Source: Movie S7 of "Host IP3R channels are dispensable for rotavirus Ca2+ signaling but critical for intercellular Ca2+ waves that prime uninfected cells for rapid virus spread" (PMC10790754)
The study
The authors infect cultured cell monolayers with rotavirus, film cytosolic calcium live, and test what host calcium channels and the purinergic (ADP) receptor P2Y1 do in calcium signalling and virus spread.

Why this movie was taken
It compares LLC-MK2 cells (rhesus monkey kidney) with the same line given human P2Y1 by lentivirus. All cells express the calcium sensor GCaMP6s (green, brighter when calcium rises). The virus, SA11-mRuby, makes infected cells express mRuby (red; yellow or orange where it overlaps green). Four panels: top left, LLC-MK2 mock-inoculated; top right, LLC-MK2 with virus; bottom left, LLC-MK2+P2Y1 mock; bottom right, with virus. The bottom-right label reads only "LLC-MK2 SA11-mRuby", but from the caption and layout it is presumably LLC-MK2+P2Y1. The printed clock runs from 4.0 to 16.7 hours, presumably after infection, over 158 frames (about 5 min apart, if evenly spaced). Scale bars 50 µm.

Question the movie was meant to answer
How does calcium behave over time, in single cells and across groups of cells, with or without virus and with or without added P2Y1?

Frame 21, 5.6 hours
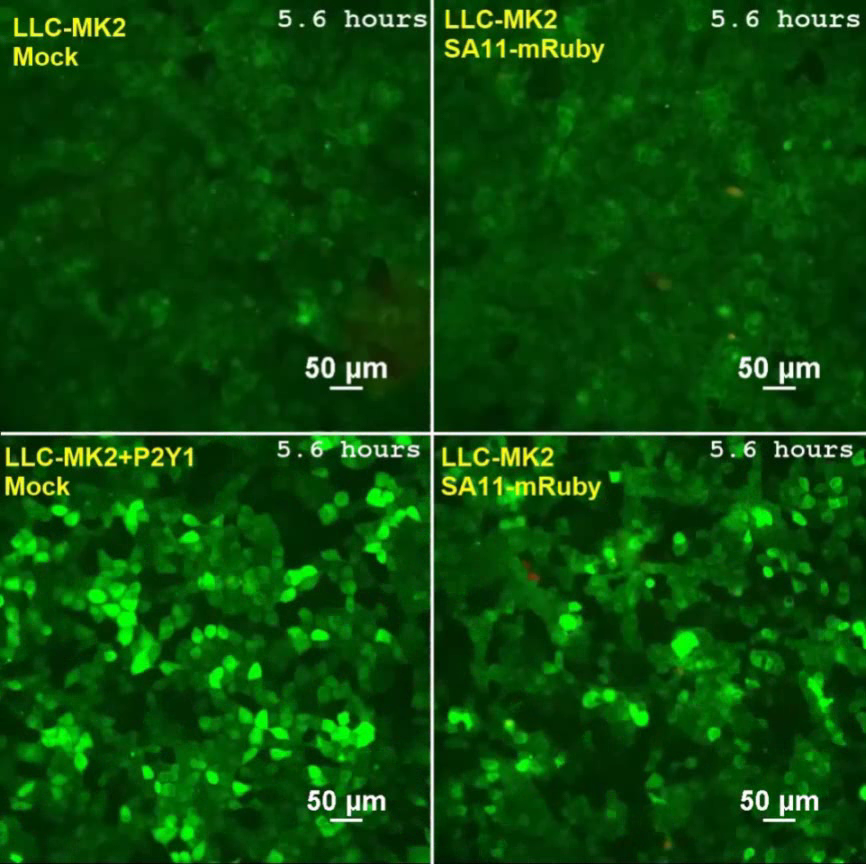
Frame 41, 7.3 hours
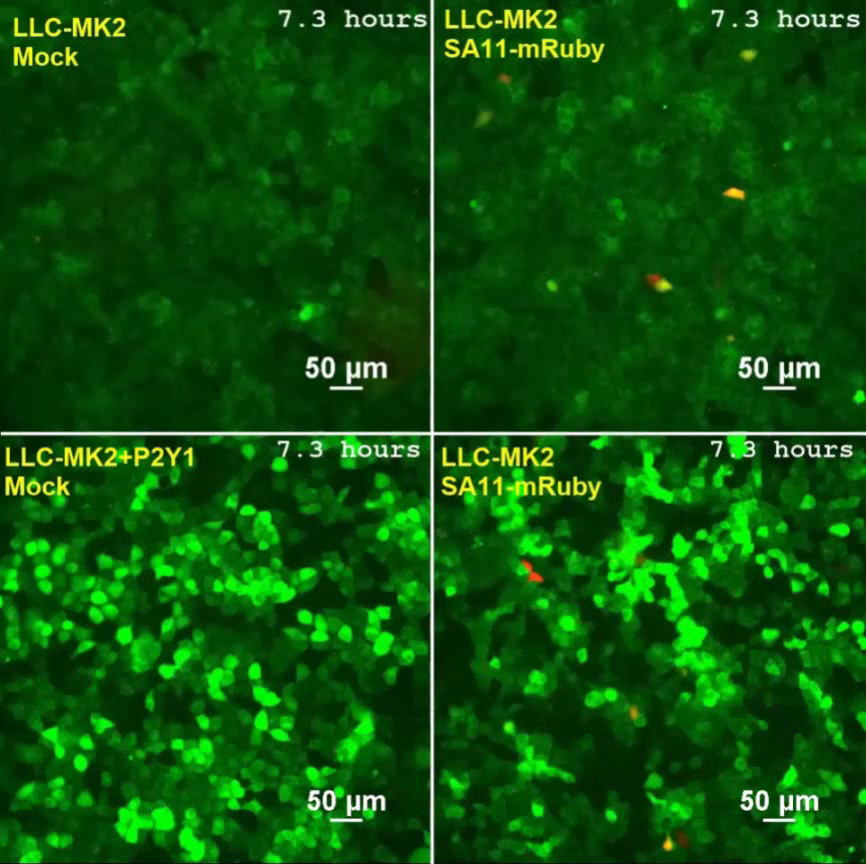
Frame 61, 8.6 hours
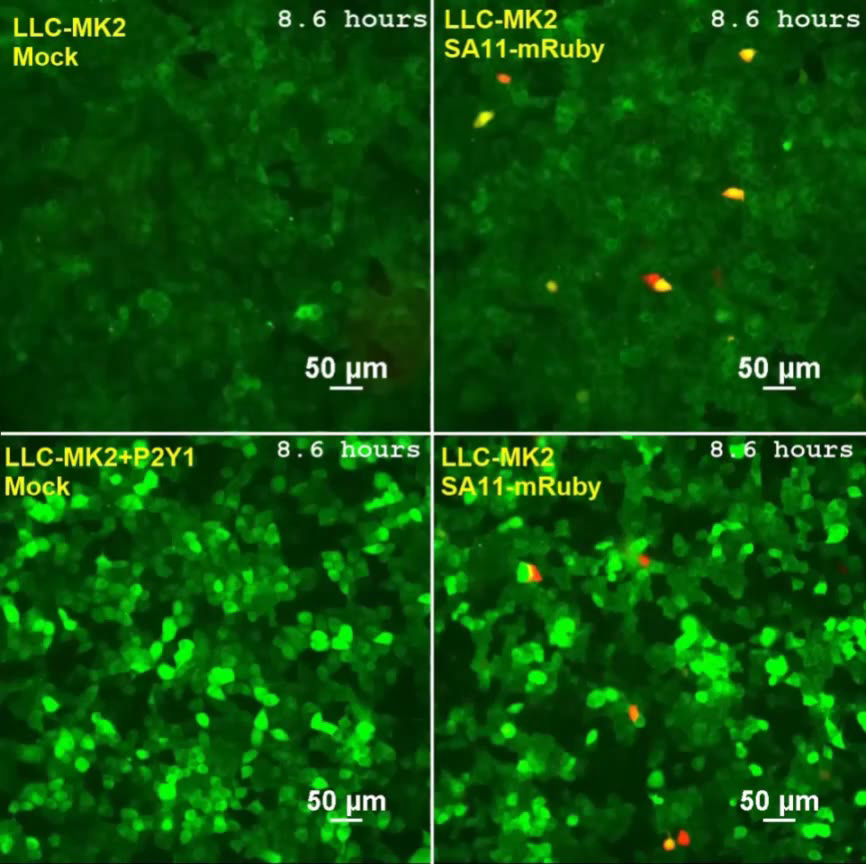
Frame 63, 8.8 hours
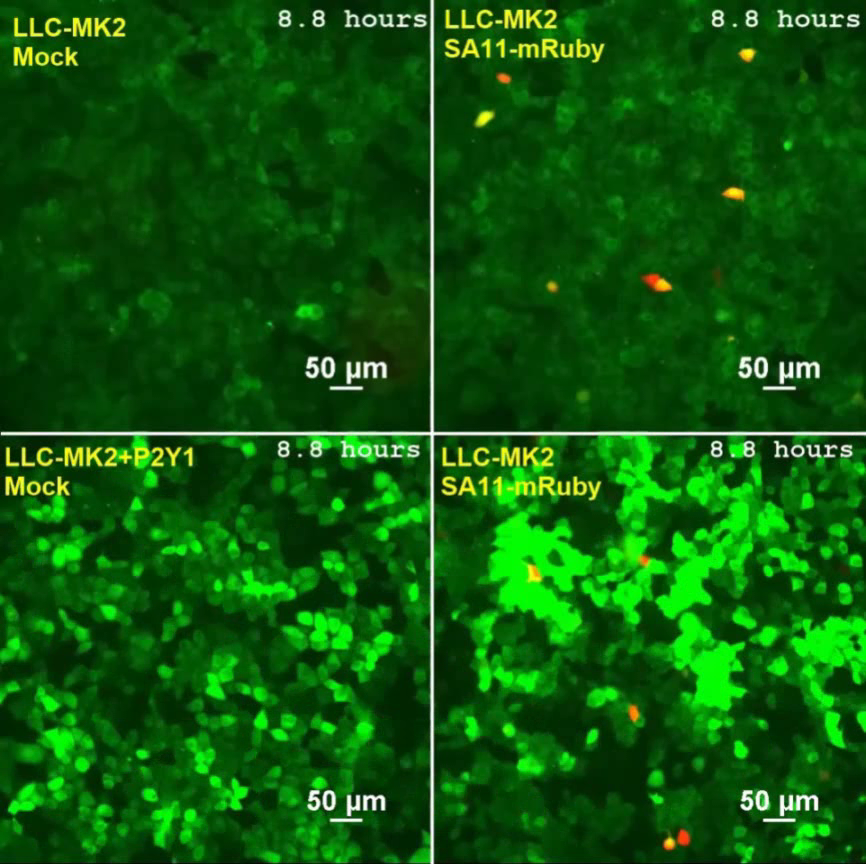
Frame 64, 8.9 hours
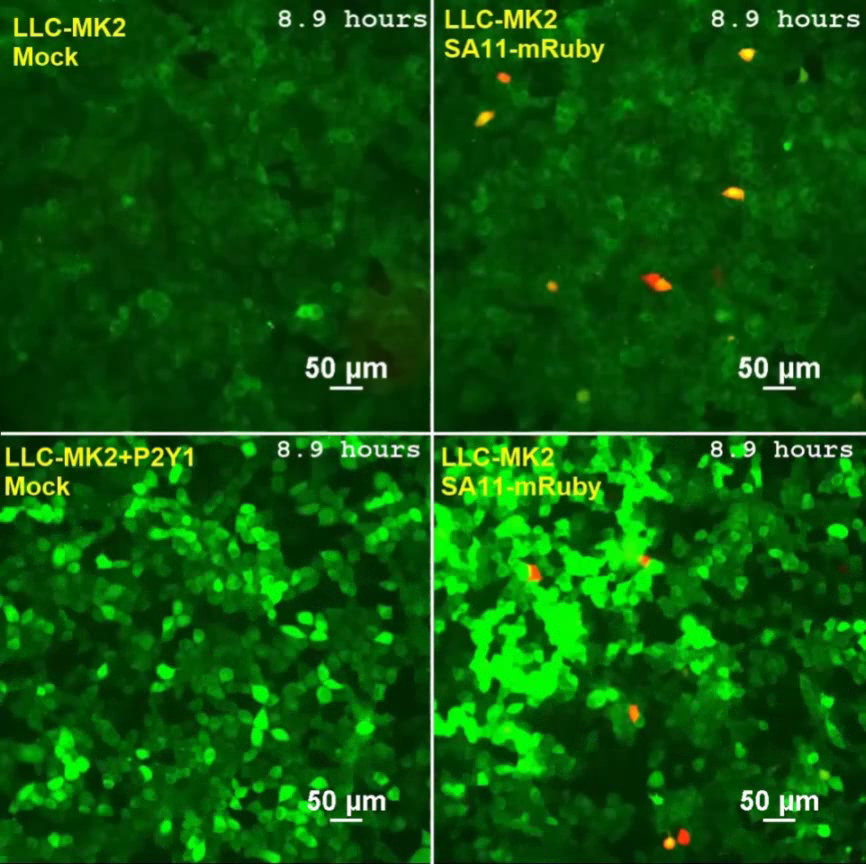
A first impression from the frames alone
In parental cells, a GCaMP6s rise seems to forecast mRuby by roughly 2.5 to 3 hours. Seen: an upper-right cell flashes at 4.3 h and the cell at the same position is clearly mRuby-positive by about 6.9-7.6 h. A second position near the right edge is calcium-bright at 7.6 h and clearly mRuby-positive by about 10.3-11 h. A third, at the right edge, is calcium-bright by 12.5 h and strongly mRuby-positive by about 15.5 h. The intervals look alike although the starts span 8 hours. Inference: early NSP4 activity or an entry-linked calcium event may start a fixed delay set by viral expression and mRuby maturation. The late starters would then be later-starting or second-round infections, not slow ones. Other lone flashes (for example at 6.1 and 6.5 h) show no obvious later mRuby, so the predictive value is unmeasured.

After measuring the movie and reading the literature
Calcium flashes do not time viral protein reliably
In one film of rotavirus-infected monkey kidney cells, 8 of 13 cells flashed with calcium 0.7-2.1 hours before the red viral reporter was clearly detectable, but 3 turned red first and 2 never flashed beforehand, so there is no fixed 2.5-3 hour forecast.

The tests that would settle the cause (NSP4-deficient virus, faster reporter, raw data) cannot be run on these movies. The test that could be run, back-tracking every red cell, came out against a fixed delay.

Rotavirus makes infected cells spike calcium, and this virus also makes them red. The first reader saw three cells flash 2.5-3 h before red. The cells are real and stay in place. Two of the three flash before clear red. The upper-right cell already flashes in the opening frame, so its start is unknown; the second shows a marginal hint of red before its flash. The third was faintly red about an hour before its first flash, when its green barely changed, and measured green bleed is too small to explain this.

Of all 13 red cells, 8 flash before red is detectable (0.7-2.1 h), 3 flash after (1.0-3.0 h) and 2 show no flash of their own before red. With a more sensitive red threshold only 4 lead by more than half an hour. The mean lead over 11 flashing cells is 0.35 h, SD 1.63 h. To half display, nine selected cells give 2.8 h, the reader's number, but the climb from detectable to half bright itself takes 1.2-3.4 h. The delay is mostly the reporter filling up.

Some results favour the reader. Flash time tracks half-display time (r 0.94, n = 11), though a shared infection time would do this. Before 7 h, 7 of 9 strongly flashing sites later turn red; with a loose threshold, 10 of 19. Mock cells flash too, at 4 and 11 sites, and 3 of 11 mock sites flash three times, so flashing is informative but not specific.

In S1 and S4, 2 clear MA104 cells of 6 (3 at most) are calcium-first, by 62 and 42 min; one spikes about 5 h after red. The scored IP3R-knockout cell and its neighbour are red first or together. HEK cells are red from the start.

Late starters as second-round infections is untested and unlikely: the paper reports no spread without trypsin, and this movie's legend mentions none.

The source paper counts spikes (Fig 7A); I found no spike-to-mRuby timing. The group's 2019 paper already says calcium onset corresponded to mRuby detection. What is left is a small distribution from one LLC-MK2 field. That both signals report one viral programme is inference. Low interest.

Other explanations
1. Fixed viral clock, calcium then mRuby 2.5-3 h later. For: nine selected cells cluster at 2.82, SD 0.63 h to half display; r 0.94 over 11 cells. Against: 3 of 11 flashing cells are red first, 2 of 13 have no earlier flash, the lead depends on the red threshold, and MA104 cells scatter. About 7%.
2. Entry-linked calcium event. For: 5 of 13 cells flash between 4.0 and 5.0 h. Against: inoculum was removed at 1 h, and later cells flash at 7-12 h near or after red onset. About 3%.
3. Unrelated spontaneous flashes. For: mock and never-red cells flash (4 mock sites against 9 inoculated sites before 7 h at +40). Against: all 12 red sites flash 2-7 times, 8 of 9 non-red sites once; but 3 of 11 mock sites flash three times, so repetition is not specific. About 10%.
4. Bleed or compression artefact. Measured at about 0.11 red per unit green. About 5%, mostly for the +5 onsets.
Separate claim, late starters as second-round infections: untested. The paper reports no spread without trypsin and the S7 legend, unlike S5, mentions none, so delayed primary infection is more likely (inference).

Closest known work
Nearest: PMC6658527 (opened by search passages). MA104-GCaMP cells with SA11-mRuby; states that onset of calcium signalling corresponded to detection of mRuby from the NSP3 gene, and that lower dose delays calcium onset. Same: spiking onset tied to mRuby onset, spread of starts. Left as new: only a 13-cell, one-field LLC-MK2 distribution of order, with 8 calcium-first and 3 red-first.
PMC11740935 (opened by search passages): NSP4 differences set the number of waves and spikes; no spike-to-mRuby lag in passages read.
PMC10790754 (source, opened): spikes per cell and wave order only.
PMC6606910 (abstract only): gene 7 fluorescent reporters including mRuby.
PMC7891116 (abstract only): commentary on ADP waves.

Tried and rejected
Not run: NSP4-deficient virus, faster reporter, raw 16-bit data, a second LLC-MK2 field (none is supplied for this experiment). Drift: cells hold position in crops. Frozen frames removed. Green-to-red bleed measured on five never-red flashes. Wide-window detection gave cell b a false first spike from its red neighbour, discarded. Label, clock and scale-bar text detected as 'red cells' was discarded by eye. S4 knockout points (729,224), (717,271) and (761,246) are treated as one cell and a close neighbour; (217,255) in S4 may carry neighbour signal. Bottom panels not scored because their background calcium activity is constant.

